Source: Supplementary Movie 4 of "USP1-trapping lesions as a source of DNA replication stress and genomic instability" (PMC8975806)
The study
USP1 is an enzyme that removes ubiquitin from PCNA, a DNA replication protein, and can also cut itself. The authors compare normal USP1 with mutants that lack self-cleavage or catalytic activity, in human cell lines, and ask how this affects DNA replication and the behaviour of USP1 in the nucleus.

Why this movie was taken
It is the wild-type case in a set of live single-molecule films (the others show the C90S and GG/AA mutants). The cell is a U2OS cell stably expressing HaloTag-USP1 wild type. Only a small fraction of USP1 is labelled, with the far-red dye JF646 (1 nM, 15 min), so that single molecules can be seen as spots; colour here shows JF646 intensity. Cells also carry Cerulean-PCNA, used to pick S-phase nuclei; that channel does not appear to be shown. One panel. The white outline is not explained; it is probably the nucleus. Raw images were taken every 30 ms; the 250 frames and printed clock (00:00 to 00:29, apparently min:s) suggest averaging in fours, about 0.12 s per frame. Scale bar length is not stated.

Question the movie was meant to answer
How do individual wild-type USP1 molecules behave in the nucleus, and how long does each stay in one place?

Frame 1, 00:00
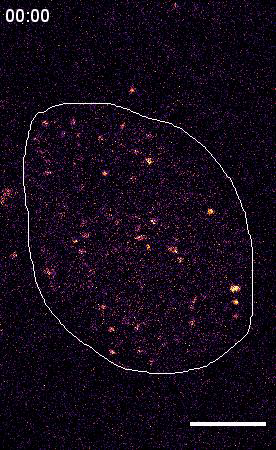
USP1, working with its activating partner UAF1, removes ubiquitin from PCNA, the ring that clamps replicative polymerases onto DNA. In S phase, stalled forks lead to ubiquitin being attached to PCNA at lysine 164, which helps recruit translesion polymerases. From other work, USP1 reverses that mark and so limits unscheduled low-fidelity synthesis (PMC3750636); purified ATAD5 complexes can unload PCNA with or without ubiquitin, so the mark need not block unloading (PMC6546911). USP1 also cuts itself at a Gly-Gly pair; the fragments stay active until the proteasome degrades them (PMC3750636). The wild type can do both, so this film asks how long a competent enzyme stays at one site before leaving; the mutants will show whether catalysis or self-cleavage is needed for release.

Here the sparsely labelled USP1 is concentrated in the nucleus: about fifty spots lie within the outline, and only a few outside. A free nuclear protein should travel far enough in about 0.12 s to smear into the haze, so the compact, bright spots, such as those near one nuclear edge, are probably molecules held on chromatin or another slow structure. Fainter, elongated spots may be molecules that moved, bound only part of the time, or lie out of focus. The brightest could hold more than one labelled molecule. One frame cannot give residence time, nor show that these sites are replication forks.

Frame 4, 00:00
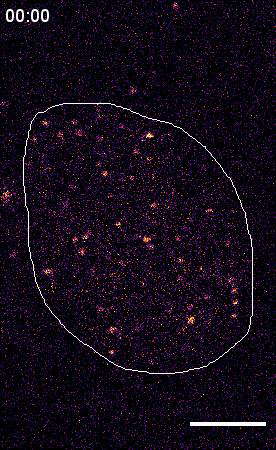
USP1 shows two behaviours over these roughly 0.4 s: some molecules stay put while others come and go between frames. Three spots lined up along one nuclear edge hold position throughout, as do several on the opposite side, so these molecules are probably tethered to chromatin, which barely moves on this timescale. Elsewhere, an interior spot lasts three frames and then is almost lost while its close neighbour remains. Loss of focus across the whole nucleus is therefore unlikely; release, dye bleaching or blinking could each explain it. Bright spots also appear where little was visible before, which fits molecules arriving from the diffusing pool, or dyes recovering from a dark state.

The brightest edge spot keeps its site but falls to about a quarter of its starting signal, supporting the idea that it briefly held more than one labelled molecule. A further molecule shows for a frame just beside it and then blurs, probably a brief visitor. Some spots outside the outline are just as stationary, so immobility alone does not prove chromatin binding.

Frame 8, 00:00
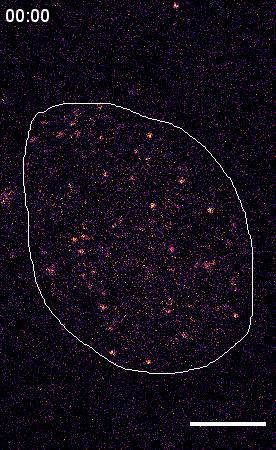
The USP1 molecules in the edge trio now part company: over this half second the lowest stays compact, the middle one is lost within the first frame, and the uppermost dims in place but can still be found until near the end. Neighbours in the same focal plane therefore change independently, as expected if each molecule leaves its own site by chance, although single-dye bleaching would look the same for the one that is lost. The dimming of the uppermost need not mean departure. Near the lower right of the nucleus, another bright spot lasts two frames and is then lost, and the bright central one breaks up and is gone by the end.

Other molecules outlast them: several in the upper and left nucleus remain in place throughout, so wild-type USP1 probably has a broad spread of residence times. One interior spot blurs for a frame and then returns sharp at the same place, which probably means blinking or brief motion rather than release, though rebinding is possible. A new compact spot in the upper right persists for two frames, consistent with capture from the mobile pool, while a diffuse smear in the lower right is probably a moving molecule.

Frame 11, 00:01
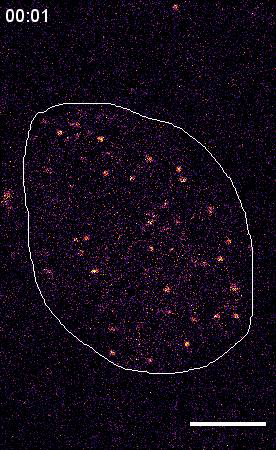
USP1 keeps exchanging at scattered sites rather than drawing on one fixed set of bound molecules. Over roughly 0.4 s, two compact spots, one in the left-centre and one in the lower middle of the nucleus, appear within a single frame and then hold position for three. That is what capture from the mobile pool should look like, although dyes recovering from a dark state remain possible. The lower-middle spot brightens and then dims without moving, so changing brightness alone should not be read as binding or release.

Meanwhile, the bright central molecule and one near the top are lost. Close to the nuclear centre, a compact spot is followed by a streak starting at the same point, then by a blurred spot along that path. This is probably one USP1 molecule leaving its site and moving before slowing again, though several molecules could overlap there.

Spots at the lower nuclear edge and in the upper interior persist throughout, extending the longer end of visible stays to about a second.

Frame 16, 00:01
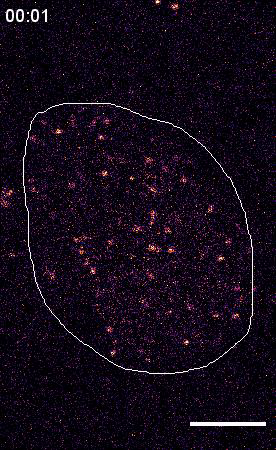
Wild-type USP1 goes from loosely confined to held again, and from held to lost, within this half second. Right of centre, a molecule that was compact shortly before shows as a vertical streak, then as two blurred patches, and then as a compact spot for three frames at almost the same site. That probably reflects local movement of a molecule that never went far, or escape and rapid rebinding; a fresh arrival from the mobile pool is less likely because the site was already occupied.

In the lower middle, a bright spot holds position until it is gone in the last frame. An abrupt loss is expected of one labelled molecule, but release and bleaching look alike. Of two adjacent molecules in the upper right, one disappears early while the other stays, again favouring independent endings. A central spot dims for three frames and brightens in place, so counting each dark gap as departure would understate residence.

USP1 at the upper left and lower edge remains throughout, while newly visible central spots, one elongated, are too brief to classify.

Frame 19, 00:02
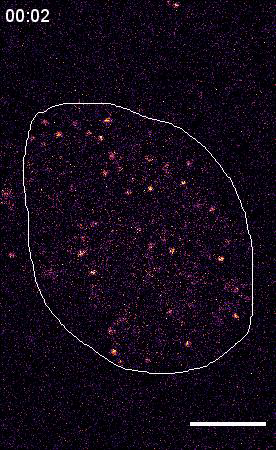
Wild-type USP1 again mixes short visits with longer stays over about 0.4 s. The elongated central signal left unclassified earlier leaves only a faint trace one frame later and is then lost, so it was probably a mobile or briefly engaged molecule. A left-centre molecule brightens in place over three frames, then vanishes in one step, which fits a single dye releasing with its USP1 or bleaching.

Molecules that stay nearby also fluctuate. In the upper interior, one dims and blurs, then sharpens again slightly displaced. Right of centre, another blurs for two frames before becoming compact at nearly the same site. Probably these remain bound to chromatin that jiggles locally, or their dyes blink, though escape followed by rapid rebinding is not excluded.

Near the top of the nucleus, a faint signal brightens and holds for three frames, a possible capture. Several other molecules, including those near the lower edge, remain throughout.

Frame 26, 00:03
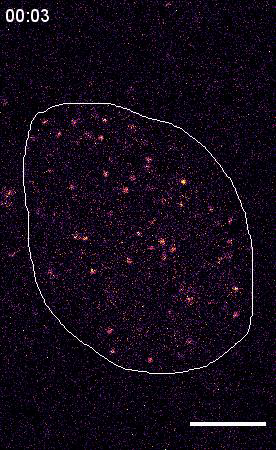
Wild-type USP1 is still turning over site by site: over about 0.8 s, one stay begins, others end, and many continue. Near the right nuclear margin, diffuse signal sharpens into a compact spot that then holds its position to the end, probably a mobile molecule captured by chromatin. Further inward, a molecule that has been fixed in place flickers and is then almost lost in the last frame. One in the upper interior fades gradually before disappearing. Gradual fading hints at drift out of focus or partial mobility rather than a single bleaching step.

In the lower right, a dim, stationary signal flares into a bright, elongated spot for one frame and then dims again nearby. A second labelled USP1 briefly visiting the same spot would explain this, although a dye fluctuation combined with motion could too.

The central and upper-right molecules remain throughout. The long-lived one at the lower edge dims in place, so it has not simply left; blinking, a small focal shift or loss of one of several labels is possible.

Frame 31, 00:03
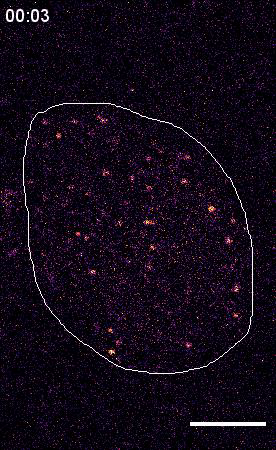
Wild-type USP1 shows independent endings again over about 0.6 s, most clearly in two close neighbours just below the nuclear centre. One holds its site for five frames, brightest in the fourth, and is gone in the last, while the molecule beside it remains. Focus loss should have affected both, so release or bleaching of a single molecule is more likely.

The lower-right site flares into an elongated signal again and is empty one frame later. That recurrence fits repeated brief visits or a molecule moving as it leaves, but not stable binding. A central molecule flickers at one position and then becomes a bright sideways streak; it may be starting to move, or a second USP1 may be passing.

Near the right side, another molecule dims and then brightens in place, so a dim frame need not mean departure. A lower-edge molecule disappears after two frames, while others at that edge and along the right margin persist.

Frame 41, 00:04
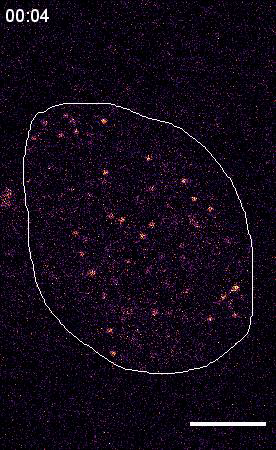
Wild-type USP1 continues both to be captured and to hold on over roughly a second. In the lower right, just inside the margin, a compact spot appears where nothing was visible and stays at that site to the end; this is probably a mobile molecule captured by chromatin, though a dye recovering from a dark state is possible. Another new spot in the upper left is held for the last few frames.

The central streak noted earlier as possible movement now looks more like overlapping neighbours. One molecule stays fixed while a neighbour on its left disappears, and a different one then sits briefly on its right before being lost. Just below, a molecule flares and elongates, then is gone, which suits motion on release, although a second passing USP1 could contribute.

Near the right margin, a spot fades and reappears repeatedly at one site. Blinking or rebinding could both do that. Molecules in the upper interior and at the right and lower edges persist, some flickering, again supporting a broad spread of residence times.

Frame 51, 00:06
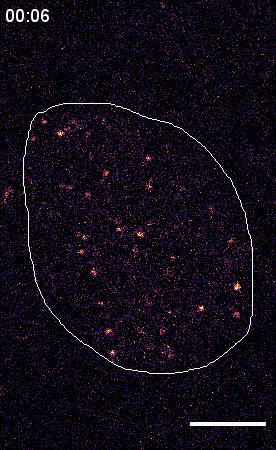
Wild-type USP1 again moves between mobile and held states over about a second. In the lower right, a diffuse patch seems to shift toward the margin and ends as a compact, bright spot. That fits a mobile molecule slowing until chromatin captures it, although separate molecules passing in turn could look the same.

A long stay ends in the upper right: its outer molecule holds position for most of the interval, outlasting two neighbours, and then fades to a trace. Below the centre, a compact spot appears, lasts a few frames and is nearly gone, more like a short visit.

The central pair dims, and the area is almost empty shortly before the end; two bright spots then appear, one very close to a previous site. Blinking, rebinding or a newly arrived USP1 are all possible, so the gap alone cannot be counted as release. Molecules at the right and lower edges and in the upper left persist, some brightening in place, which argues against general focus loss.

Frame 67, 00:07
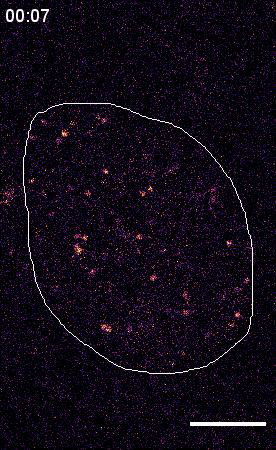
Wild-type USP1 separates more clearly here into brief visitors and long-stay molecules. A left-centre group, a bright molecule at the upper left and one in the upper interior stay near the sites they have occupied since the first frame, so apparent stays now reach about eight seconds. Repeated rebinding or replacement at one site could mimic this.

The clearest ending is at the lower-left edge. Two neighbours there have also been visible since the start; the lower vanishes within about a frame or two after nearly eight seconds, while the upper persists and broadens, perhaps because a second molecule has joined it. An abrupt, independent loss favours release or bleaching of one labelled molecule over focus loss.

Elsewhere turnover is quick. The bright central pair fades early and a bright lower-right molecule is seen in one frame only. Compact spots right of centre fade within about 0.4 s, probably short engagements. In the upper interior, a bright pair fades; below it one molecule brightens and a second appears beside it. Both remain at the end, which fits a new capture next to an existing one. A right-margin molecule also dims while signal appears nearer the edge, where movement and replacement look alike.

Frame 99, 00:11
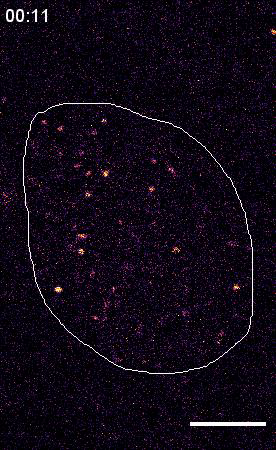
Wild-type USP1 now shows a long-lived fraction clearly. Over about four seconds, the left-centre group thins to two stacked molecules that are found at nearly the same sites each time, as are one in the upper interior and one right of it. The left-centre and left upper-interior sites have been occupied since the first frame, close to twelve seconds, and the one to the right since about 00:01, so these molecules are probably stably engaged with chromatin, although rapid replacement at one site is not excluded.

Shorter stays end around them. The lower-left edge signal shrinks to one spot and is gone within about two seconds, while the right-edge neighbours last somewhat longer. An upper-right molecule holds for one to two seconds before being lost. Near the right margin, a site occupied since the start is faint for about half a second, then recovers and ends brighter than before; blinking, or capture of another molecule at the same place, could explain that. The bright arrivals at the left edge and right of centre are too recent to classify.

The upper-left molecule disappears for about two frames, then returns slightly displaced; blinking with local chromatin motion, or replacement, could explain that.

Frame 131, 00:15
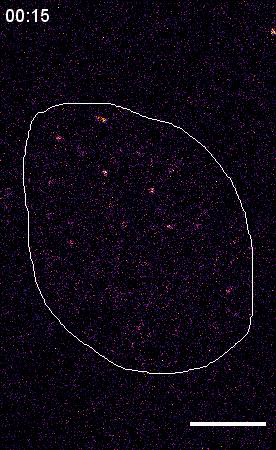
The wild-type USP1 population is sorting by lifetime: most visible stays end over these four seconds, while two molecules in the upper interior and one near the top keep almost exactly the same positions. The left upper-interior site has been occupied since the first frame, now nearly sixteen seconds; the other two became visible at about 00:01, so they are apparent captures that have lasted about fourteen seconds. Such steadiness suggests a tight hold on slow chromatin, although replacement at the same site remains possible.

Several other long stays end abruptly. The lower left-centre molecule goes dark in one step while bright, after about twelve seconds, and its upper neighbour dims over the next one to two seconds. Two upper-left molecules present since the start are lost after roughly fourteen seconds. The right-margin molecule stays bright for more than two seconds, then dims, with faint signal slightly displaced. The left-edge arrival vanishes within a second, a short visit.

Fewer than half as many molecules are visible by the end. Because those that remain stay sharp, general focus loss is unlikely; the diffuse nuclear signal has faded as well, which release alone would not cause, so JF646 bleaching probably thins the labelled pool and these dwell times underestimate true residence. Faint new spots still appear around the centre, so some exchange probably continues.

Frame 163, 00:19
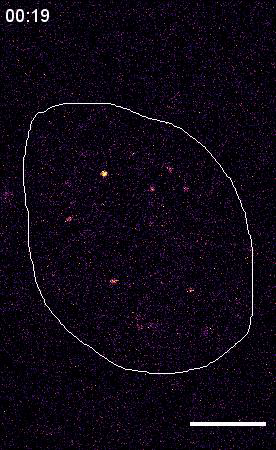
Wild-type USP1 keeps a small, very durable bound fraction while other sites turn over. The two upper-interior molecules are still at the same sites, extending their apparent stays to about nineteen seconds on the left and about eighteen on the right. The right one dims for about half a second early and then recovers in place, so blinking or local rebinding may bridge that time. The left one brightens sharply at the end, perhaps from dye fluctuation or a second labelled USP1 arriving. The molecule near the top, first seen at about 00:01, is lost in one step early on, closing an apparent stay of about fifteen seconds with both arrival and ending in view.

Intermediate stays are also clear: a molecule at the lower-left edge appears early at full brightness, holds for almost three seconds, then is lost in one step, as expected for release or bleaching of a single label. Right of centre, another ends after about three and a half seconds. In the left-centre, a new molecule is captured well above an existing one before that signal finally fades, so it is a separate arrival and not a relocation.

Two compact spots in the lower half are visible only at the end, and the number of molecules falls only slowly, so fresh capture probably continues alongside bleaching.

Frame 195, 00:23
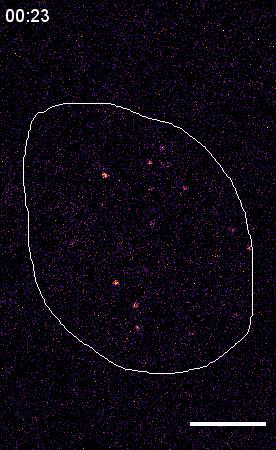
A small subset of wild-type USP1 keeps its hold on slow chromatin while the rest of the visible population is replaced. The left of the two durable upper-interior molecules is still bright and almost unmoved, taking its apparent stay to about twenty-three seconds. Its partner fades gradually to a faint, intermittent signal, so continuous binding there is less certain; gradual dimming suggests loss of one of several labels or slight defocus more than a single release.

Of the two lower-half arrivals left open before, the right one is lost within about 0.4 s. The left one also goes dark within a second, then a bright spot returns very close by and holds for nearly three seconds, so blinking, rebinding or replacement may join the two. The left-centre molecule is lost after about 0.6 s, an apparent stay of two to three seconds. In the upper right, new molecules appear midway and sit close to two already held there, making a cluster. The uppermost brightens and then fades at the end while its neighbour stays bright, so their endings are independent. A dimmer molecule in the cluster, held since about 00:08, is lost as well.

Near the bottom, one site dims and recovers in place and a new spot appears just above it. Arrivals are thus still offsetting losses, as expected if unbleached USP1 remains in the mobile pool.

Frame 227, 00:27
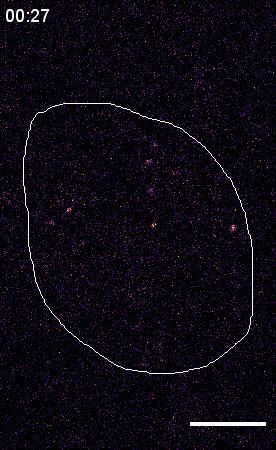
The longest-held wild-type USP1 finally disappears. The left upper-interior molecule stays fixed and bright for about two and a half seconds, then goes dark between one frame and the next, ending an apparent stay of roughly twenty-six seconds counted from the first frame. A molecule to its right and another near the centre keep their sites, so focus loss is unlikely; the single step suggests one dye at the end, lost by release or JF646 bleaching, and bleaching would make even this stay an underestimate.

Elsewhere, two of the bright lower-half molecules are gone within about 0.7 s and the third fades over the next two seconds. Compact spots left of centre and near the lower-left edge each appear, hold their site for about 0.7 to 1 s and are lost, so these were short visits. By contrast, a right-margin molecule becomes bright midway and holds for about two seconds, which fits capture.

The lower half ends almost empty, so arrivals no longer offset losses. Bleaching is probably depleting the labelled pool, though a new left-centre spot suggests some mobile labelled USP1 remains.

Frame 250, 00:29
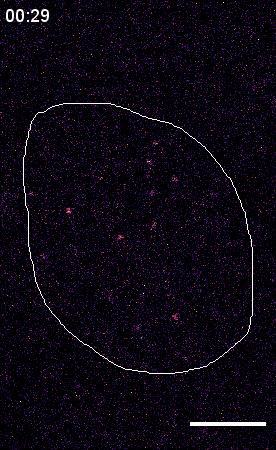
Wild-type USP1 is still being captured as the film ends, so the emptier lower half did not mean the labelled mobile pool was used up. New compact spots appear left of centre, where one is held for about a second, and in the upper right and lower right, the last two too late to classify. In the lower middle, signal stays in place for about half a second and then dims, but at a site that has glowed on and off since about 00:18, so this is more likely blinking or renewed binding there than a first capture.

The right-margin molecule dims, then brightens and stays fixed for about a second, with a second molecule visible just outside it; it is then lost while still bright, as expected for release or bleaching of one label, and the neighbour goes within the next frame or two. The left-centre molecule, new in the last note, holds throughout, now about three seconds. A bright neighbour is caught for only about two frames, probably a short visit. Centrally, one molecule fades and reappears in place, so blinking or rebinding again blurs its residence time.

Overall, apparent stays run from fractions of a second to about twenty-six seconds. Whether release needs catalysis or self-cleavage requires the mutant films.

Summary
USP1 removes ubiquitin from PCNA, so it must find its substrate on chromatin, act and leave. Here sparsely labelled wild-type USP1 is concentrated in the nucleus, where mobile molecules give blurred signal and held ones give compact, fixed spots. At 00:00–00:01 about fifty spots are visible; some persist while others appear, streak or vanish within fractions of a second. Of 40 sites steadily lit over the first 0.6 s, about 24 are still occupied at 3 s, 15 at 5 s and 8 at 10 s. One upper-interior site is lit without a real gap from the first frame to 00:25 and then goes dark in a single step, an apparent stay of about 26 s, though not necessarily by one molecule. A molecule near the top is seen both to arrive (about 00:01) and to end, about fifteen seconds later. The number of visible spots falls about fourfold by 00:15 and more slowly to about eight at the end, while new spots up to 00:29 suggest capture continues.

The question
Partly. Individual wild-type USP1 molecules behave heterogeneously. Many are held for less than a second, others for a few seconds, and a substantial minority of the sites lit at the start for ten seconds or more. The dense early frames, 00:00–00:04, show brief visits and independent endings between neighbours; single-step losses of bright spots near 00:12, 00:16, 00:19 and 00:25 show long and intermediate stays ending. The movie does not give true residence times. Spots and diffuse nuclear signal fade together, with time constants of about 13 and 14 s, and release alone would not dim the diffuse pool; bleaching is therefore probably what limits the longest stays. Gaps may be blinking or rebinding, and replacement can mimic a long stay. PCNA is not shown, so binding at replication sites is not demonstrated. Spots thin at similar rates in the C90S and GG/AA films (about 16 and 14 s, one cell each), which again points to the dye; the count alone cannot say what catalysis or self-cleavage contributes to release.

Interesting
1. USP1 may return to the same sites. An upper-interior site right of the durable one is occupied from the first frame to about 00:08, mostly empty until about 00:17, briefly lit, and lit again from about 00:21 to the end, within about one spot-width. A lower-middle site also glows on and off from about 00:18. This could mean rebinding at favoured sites, blinking, or chance. Confidence is moderate for recurrence, low for cause. Two-dye labelling with PCNA imaging, compared against randomised positions, would test it.

2. Bound and mobile USP1 lose signal in parallel, yet single captures continue to the end. Bleaching of the whole labelled pool, with bound molecules resupplied from what remains, could explain this. Confidence is high for the pattern, moderate for the mechanism, and slow focal change may contribute. Varying frame intervals and laser dose, with HaloTag-H2B as a bleaching control, would separate these.

3. Some signal outside the outline, beside the left margin, stays nearly in place from 00:00 to 00:04. The mock film, with JF646 but no HaloTag construct, shows no clear single-molecule spots in the nucleus but has a few blurred patches outside it, so dye held elsewhere is a likely source; USP1 in the cytoplasm or another cell is not excluded. Confidence in its identity is low. Organelle markers would discriminate.

